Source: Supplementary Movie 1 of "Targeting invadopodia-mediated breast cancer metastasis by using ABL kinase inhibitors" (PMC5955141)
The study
The authors treat MDA-MB-231 human breast adenocarcinoma cells with ABL kinase inhibitors (imatinib, nilotinib or GNF-5) or with DMSO solvent as control, and test invadopodia, matrix degradation, motility and invasion, in culture and in mouse xenografts.

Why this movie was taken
It is probably the DMSO control of the 3D scratch wound assay. Cells were plated on Matrigel, a scratch was made through the Matrigel-cell layer, and a top layer of Matrigel was added, so the cells are embedded in matrix. Drug or DMSO was then added in medium with 10% serum. Phase images (IncuCyte Zoom), no fluorescent marker, single panel. The scratch is the horizontal band across the frame, with cells above and below. One frame per hour for 12 h, 13 frames; printed clock from day 0, 0:27 to day 0, 12:27. Scale bar 300 µm; field 1.43 × 1.97 mm.

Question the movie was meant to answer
How do the cells on either side of the scratch behave over 12 h, and does the width of the cell-free band change?

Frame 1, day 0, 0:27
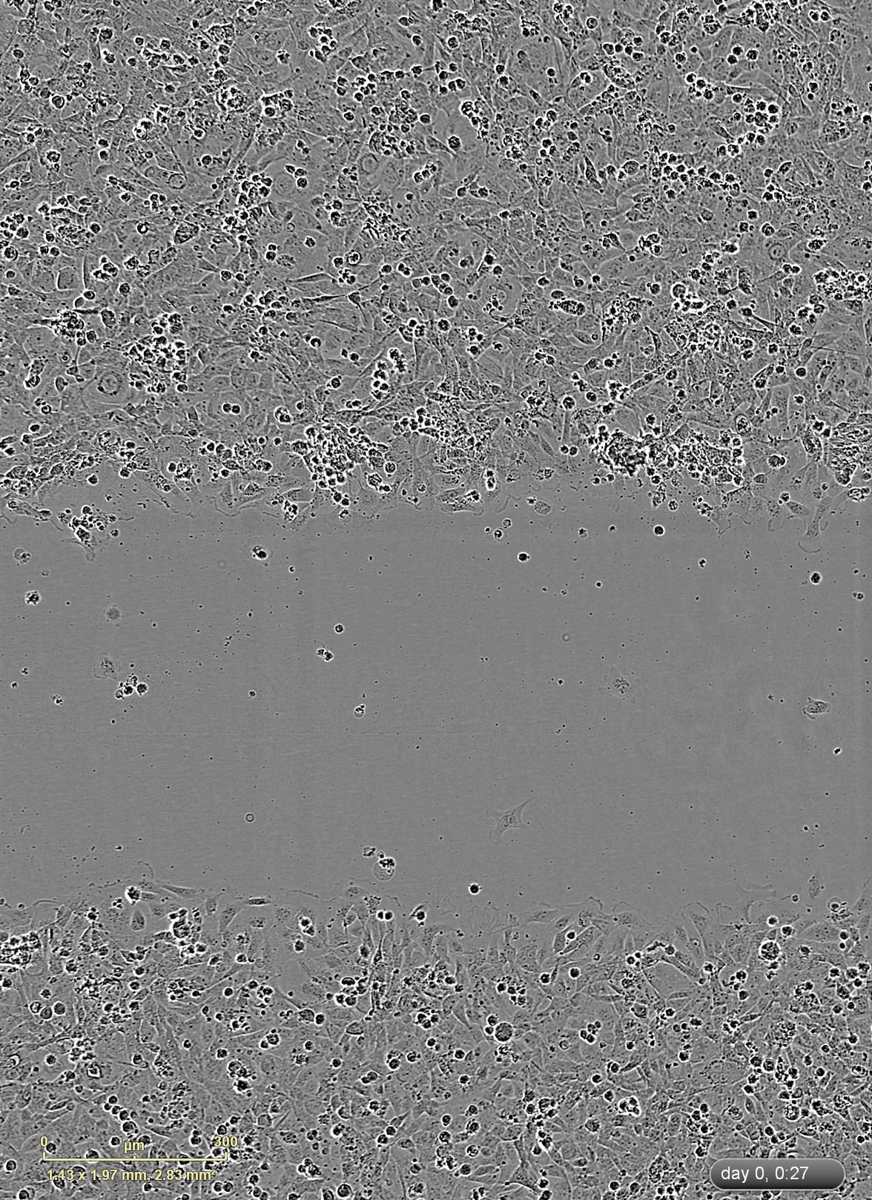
MDA-MB-231 cells are mesenchymal-like, triple-negative breast cancer cells with little E-cadherin, so they tend to migrate individually or in loose streams rather than as a sealed epithelial sheet. Here they are sandwiched in Matrigel, so entering the scratch should require actin-driven protrusion, integrin traction and a way through the matrix, either by squeezing or by proteolysis. In other work, ABL kinases promote invadopodia and matrix degradation through cortactin phosphorylation and MMP activity. The assay asks whether ABL inhibition slows this invasion; this well is probably the DMSO control, so it should give the baseline.

At this first time point the cells form two dense populations facing a nearly empty band roughly 600–650 µm wide. Many are spread or spindle-shaped and therefore adherent, and some at both margins already extend thin, flat lamellae into the gap, as expected of cells with a newly freed edge. Numerous rounded cells lie among them; without a marker, mitotic, loosely attached and dying cells cannot be separated. Granular clumps near the upper margin are probably cells and matrix piled up by the scratch. The few isolated cells in the band, one of them stellate and spread, were probably left behind by scratching. Migration cannot be judged from one frame.

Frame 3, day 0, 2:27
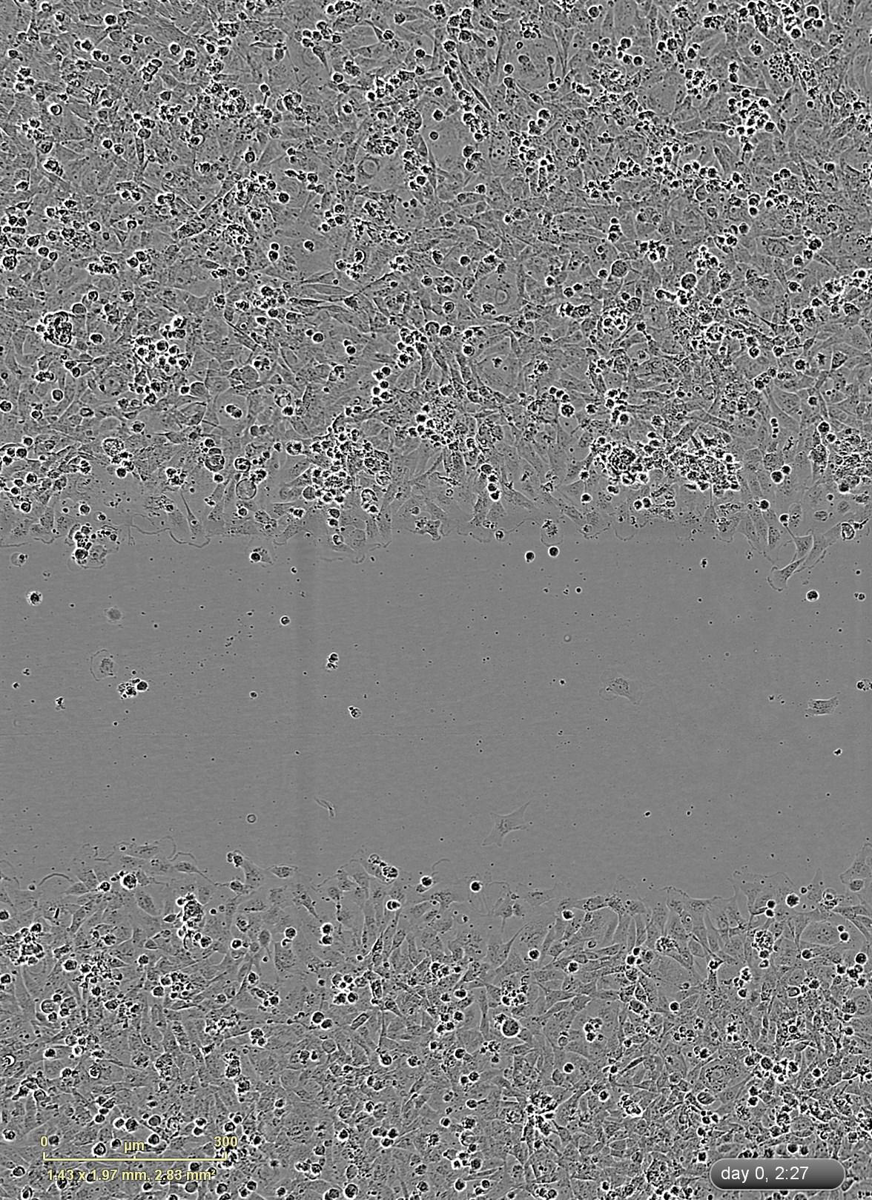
Both populations have begun to move into the scratch, mainly by crawling. Each margin advances very roughly 30–50 µm in two hours, narrowing the band to about 550 µm, while attached cells inside it barely shift, so this is not stage drift. Two hours is also too short for proliferation to contribute much.

Edge cells lead with broad, thin lamellae, probably built by Rac- and Arp2/3-driven actin assembly. At the upper margin, flat cells emerge ahead of the granular clumps, which stay nearly in place. Toward one end of this margin, a leader stretches far into the gap and others follow, an uneven front that fits loosely coupled cells.

Isolated cells in the band change shape but make little net progress, so crowding behind the margin may give edge cells their direction, perhaps through contact inhibition of locomotion. The prompt start could mean crawling along a matrix surface or interface; these images cannot show whether proteolysis is needed. Some rounded cells in the gap change position and are probably loose.

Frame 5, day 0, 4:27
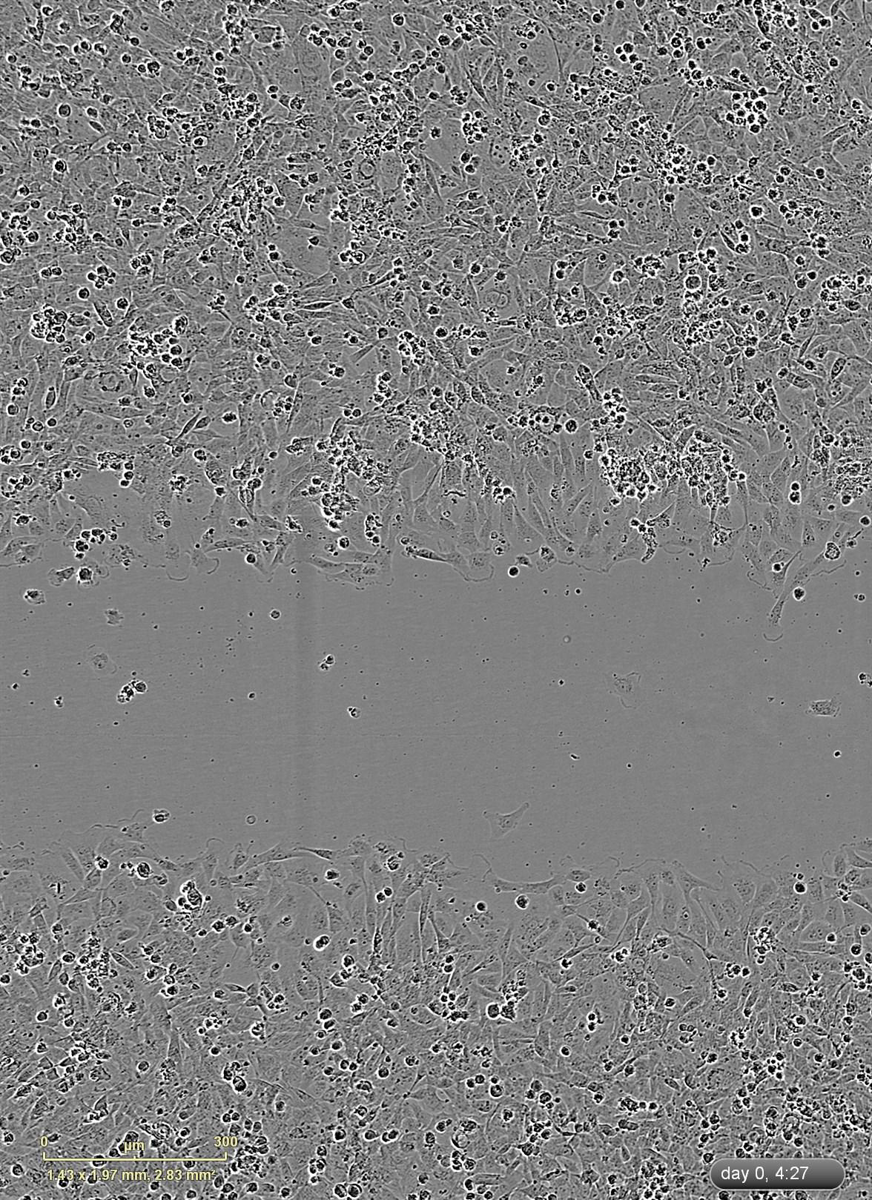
Both populations keep crawling inward at about the earlier pace or slightly faster. Each margin gains roughly 30–50 µm, leaving a band about 450–470 µm wide, so there is no sign yet of a matrix barrier slowing them.

Recruitment now extends behind the front. Between the granular clumps at the upper margin, spindle cells lengthen and point toward the gap, and similar files form in parts of the lower population. As edge cells vacate space, those behind probably polarise into it, held in loose streams by neighbour contact and weak adhesion. The clumps mostly stay put, though small pieces near the front shift forward, perhaps dragged by crawling cells.

The leader noted earlier extends its tip about 80 µm farther, with a thin trailing body, well ahead of its neighbours. Isolated spread cells still only change shape, supporting a role for crowding in direction. Near the opposite end of the upper margin, two compact cells stranded since the start, one a bright sphere and one a pale disc, begin to flatten where they sit. Some stranded cells are thus alive and still re-attaching after the scratch, so recovery from it, as well as missing neighbours, could delay their migration. Invadopodia and proteolysis remain unresolved here.

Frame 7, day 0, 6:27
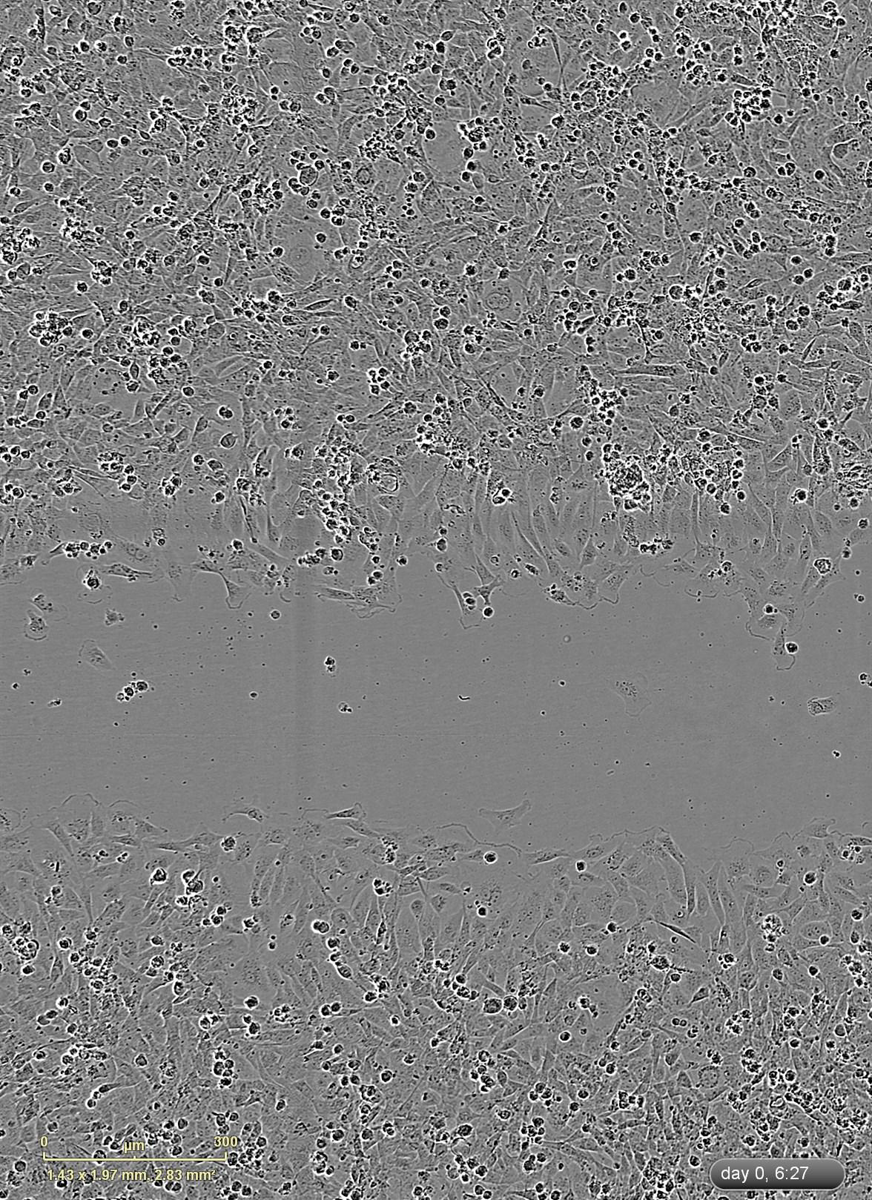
Both populations keep closing the scratch at a steady rate. Each margin gains about 40 µm, leaving a band roughly 370–390 µm wide. This constancy suggests that the front is limited by the crawling speed of its cells, with no sign yet of a matrix barrier or fading response.

Behind the upper front, spindle cells now lie side by side, pointing into the gap, so recruitment has deepened. Part of one granular clump stretches toward the gap and another gathers into a tighter mass, probably as crawling cells drag and contract around them; the clumps are thus less fixed than they first seemed.

The leader's tip gains about 50 µm, but its long thin tail is gone and neighbours crowd close behind, consistent with rear retraction after extension. Near the opposite end of that margin, the spread cells ahead of the front have mixed origins. One flat cell has left the front, fitting weak cohesion, and meets the re-spreading sphere before the two part again. That stranded cell is now flat too, while the former pale disc spreads only slightly. The stellate cell near the lower margin barely moves as the front reaches it.

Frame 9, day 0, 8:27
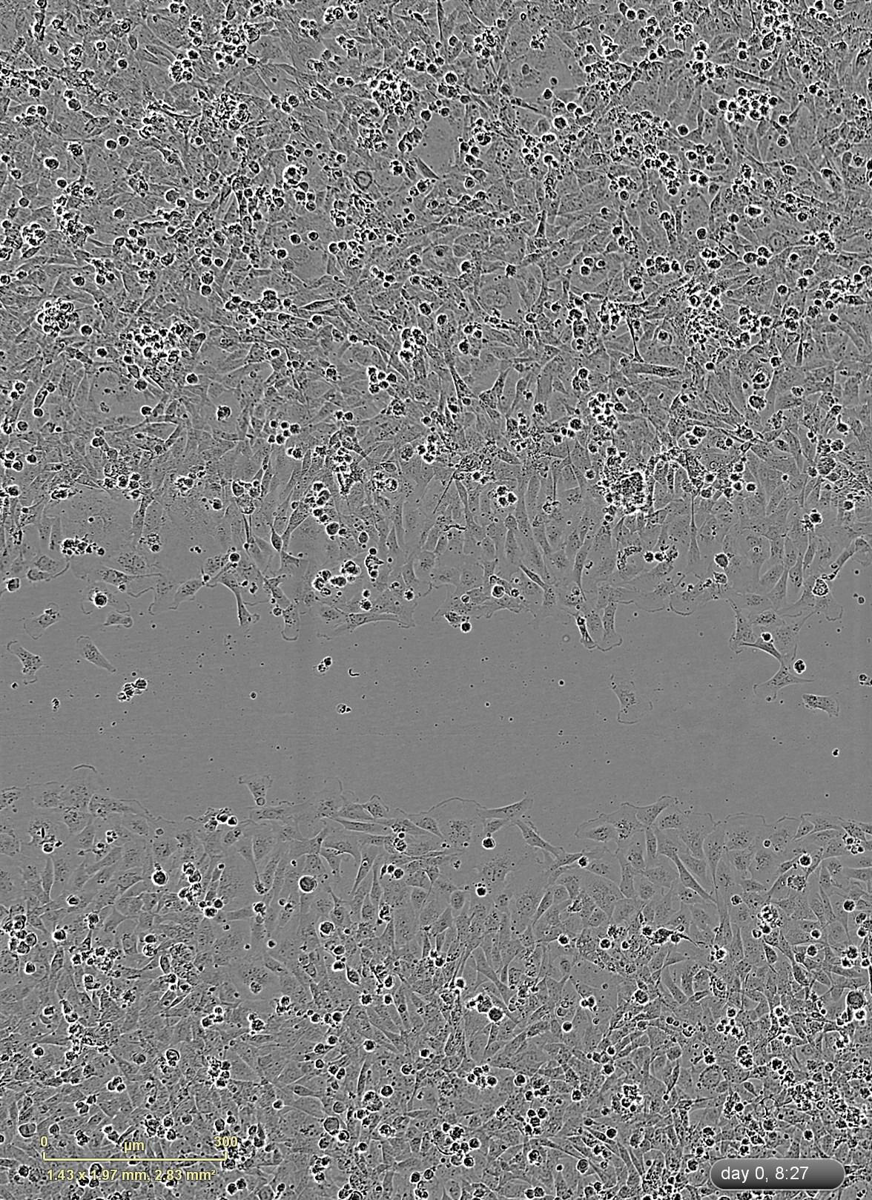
Both populations keep crawling inward with little or no slowing. Each margin gains roughly 30-40 µm, leaving a band about 300-320 µm wide, about half its starting width. Migration probably still dominates: flat cells just behind both fronts remain well spread, as if the population is thinning out into the space rather than being pushed by new cells.

At the upper margin, the loosest granular clump breaks into smaller groups of rounded cells that move toward the gap, probably carried by cells crawling beneath them, while the compact clump beside it creeps only about 10-20 µm. The leader's tip gains about 30 µm, then about 15 µm, as much in all as in the previous two hours, and ends in a branched shape with several protrusions, perhaps probing several directions before its next step.

Isolated cells now differ. Of the pair that met and parted ahead of the upper front, one crawls about 60 µm farther into the gap, while cells farther out mostly reshape in place. This fits repulsion after contact, though health or adhesion could differ. The stellate cell near the lower margin has joined the advancing edge.

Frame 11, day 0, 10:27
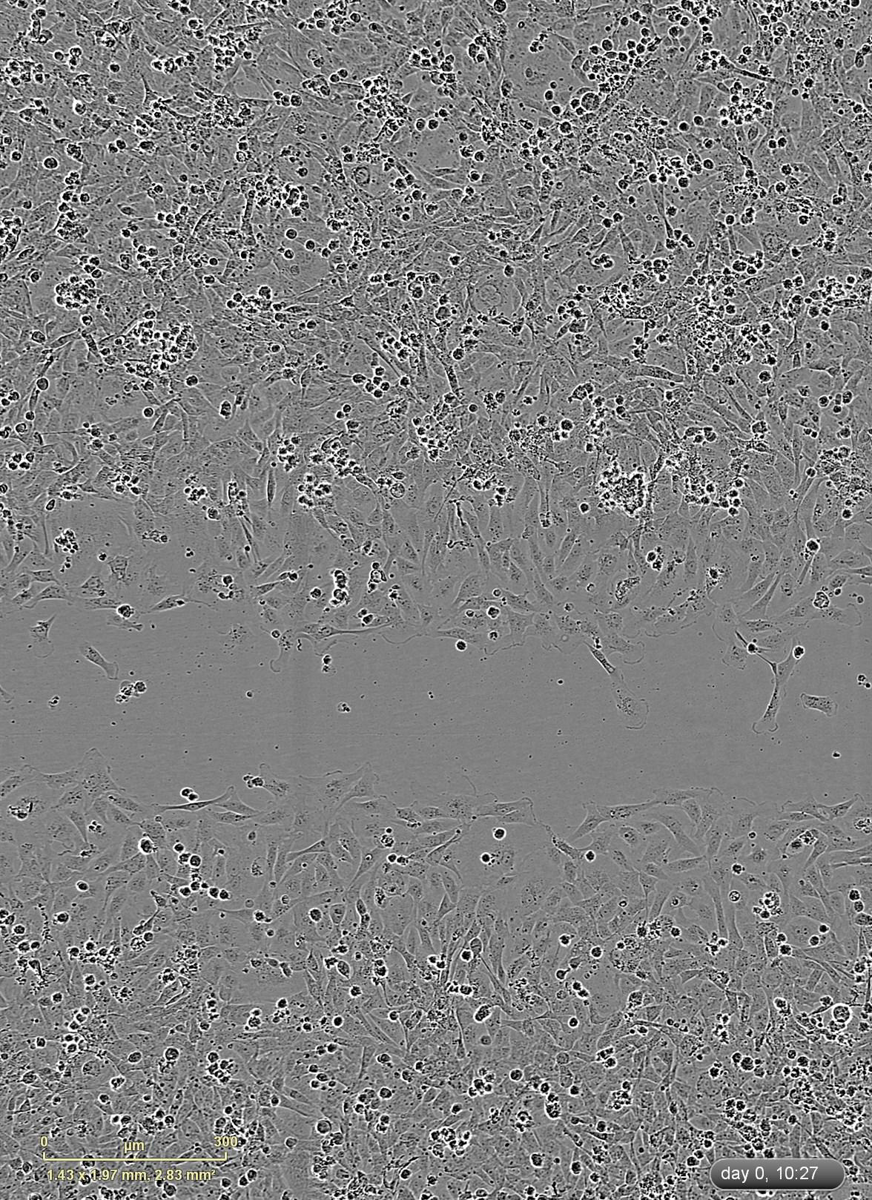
Both populations keep closing the scratch by crawling, but they no longer match. The upper margin still gains roughly 25-40 µm, while the lower one falls to about 20-25 µm from 30-40 µm in each earlier interval, leaving a band about 230-270 µm wide. Several lower edge cells now lie along the margin rather than pointing into the gap, which could explain the slowing; the cause is not shown.

Closure increasingly depends on individual cells reaching ahead. The branched leader at the upper margin resolves into one elongated axis, its fan-like front about 55 µm farther on, passing beside a stranded cell without joining it. This fits one protrusion winning over its rivals, probably through local Rac activity and rear contractility. Farther along, a spindle cell stretches from the front to another stranded spread cell, forming a short chain; transient contact is more likely than stable junctions.

Other isolated cells hardly move, so open space alone does not drive migration. Behind both fronts, cells remain flat and well spread, still favouring dispersal over growth pressure. Small rounded groups near the upper front keep moving gapward by about 25-30 µm, close to the front's own pace, probably carried by crawling cells, while the compact clump farther back hardly moves.

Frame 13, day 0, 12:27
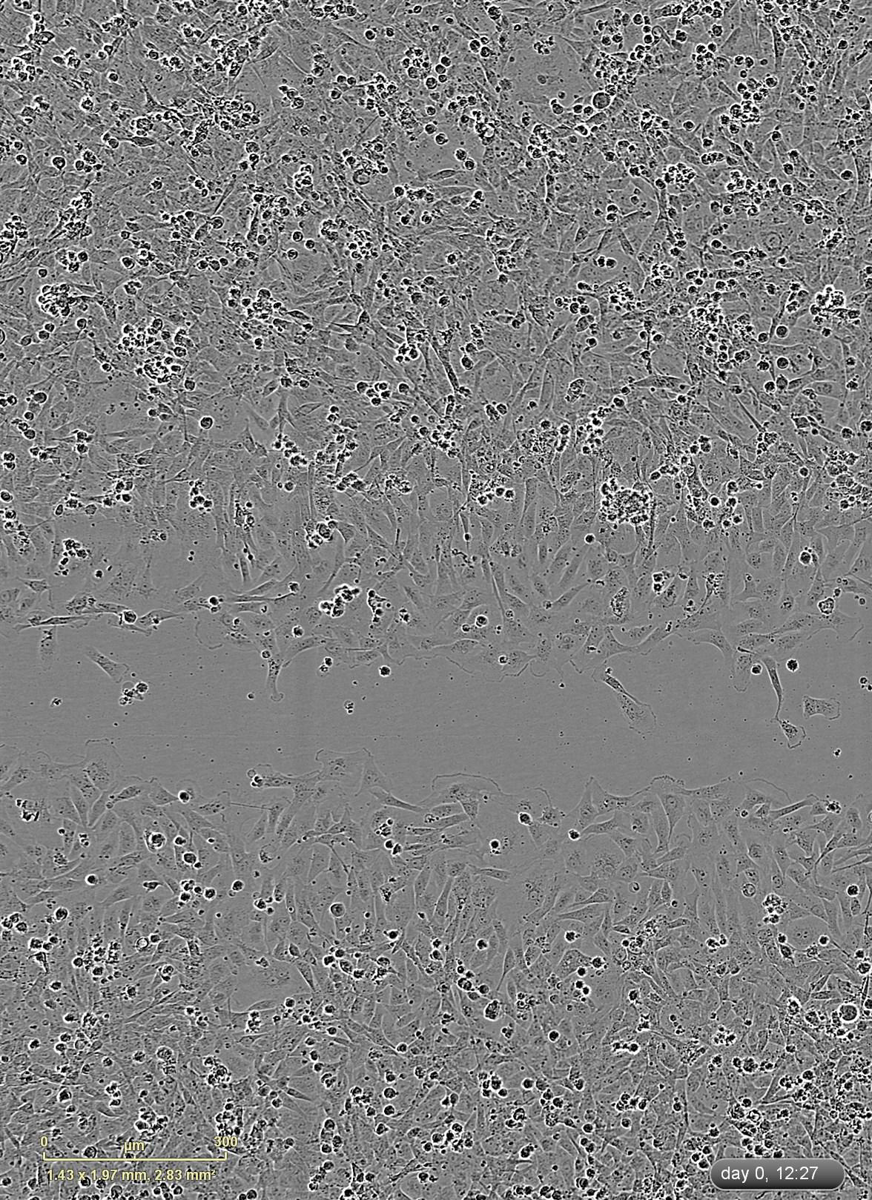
Both populations keep crawling inward, and the scratch is still open at 12 h. The upper margin gains roughly 30 µm and the lower one only about 10-25 µm, leaving a band about 170-220 µm wide away from leaders, so the lower margin's slowing persists. Over the movie about two-thirds to 70% of the gap has closed, at close to 19 µm/h for the upper margin and 16 µm/h for the lower.

The lower edge advances on broad, smooth lamellae. Partway along the upper margin, a new leader reaches about 50 µm ahead. The older one gains only about 25 µm, and a second, spindle-shaped cell now trails behind it, joined to it by a thin neck; the pair fits loose, follow-the-leader streaming with weak cohesion. In the chain, the spindle cell has let go of the front and shortened against the stranded spread cell, which still barely moves; both now sit as a separate pair in the gap. Small rounded groups near the upper front again shift gapward, probably carried by crawling cells.

Steady advance of such flat cells favours movement along a matrix surface or interface, so invadopodia need not be limiting. Any ABL effect needs the treated wells.

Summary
MDA-MB-231 cells invade an opened space mainly by crawling. Actin-driven lamellae and integrin traction probably power this, and weak cohesion lets cells leave in loose streams. At 0:27, two dense populations faced a band about 610 µm wide, with lamellae already at its edges. By 4:27 both margins had advanced, leaving about 455 µm, and spindle cells behind the upper margin were lengthening toward the gap. By 6:27 (about 375 µm) these cells lay side by side deeper in the population. By 10:27 (about 250 µm) individual cells reached well ahead of the upper front. At 12:27 about 170-220 µm remained.

The two margins diverge late. Both advance at nearly 20 µm/h until 8:27; then the lower one falls to roughly 10 µm/h while the upper one eases only slightly. The leader at 10:27 is a front cell that passed beside a stranded cell, which stayed separate. Elsewhere a front cell did meet a stranded cell, then detached from the front. Flat cells behind both fronts favour dispersal over growth pressure.

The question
Cells on both sides move inward, and the cell-free band narrows by about two-thirds in 12 h without closing. The movie answers this clearly: compare 0:27 with 12:27, with 4:27, 6:27 and 10:27 showing progressive closure. The upper margin moves roughly 225 µm and the lower roughly 190 µm. Cells stranded in the gap barely move, which rules out stage drift as the cause.

The mechanism is only partly answered. Flat, spread cells indicate crawling, but phase images do not show depth, invadopodia or matrix degradation. In the paper's other three movies, measured the same way, the band narrows by about 270-350 µm, against about 400-420 µm here. That fits this being the control and a slower front under ABL inhibition, but these are single representative wells whose treatments are inferred from file order.

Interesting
1. Most stranded spread cells reshape but remain nearly in place for hours, while fronts advance about 200 µm. Two compact stranded cells flatten from about 4:27, and one of a pair that touched and parted then crawls about 60 µm. Crowding or contact may be needed for directed movement; slow recovery after scratching is an alternative. The observation is firm, the cause uncertain. Seed viable, labelled cells at graded densities in the gap and track them.

2. A compact clump behind the upper margin creeps about 80 µm gapward, much less than the front, while small rounded groups nearer the edge keep close to the front's pace late in the movie. The population may stretch as it advances, with crawling cells dragging the clump. Sure of the drift, unsure of the cause. Track nuclei and matrix-embedded beads at different depths, with and without myosin inhibition.

3. Fronts advance promptly as flat lamellae despite the Matrigel overlay. Cells may follow an interface between layers, making closure largely independent of proteolysis. This is a plausible guess. Image fluorescent Matrigel and cells in confocal stacks, add degradation-reporting matrix, and test a broad MMP inhibitor.

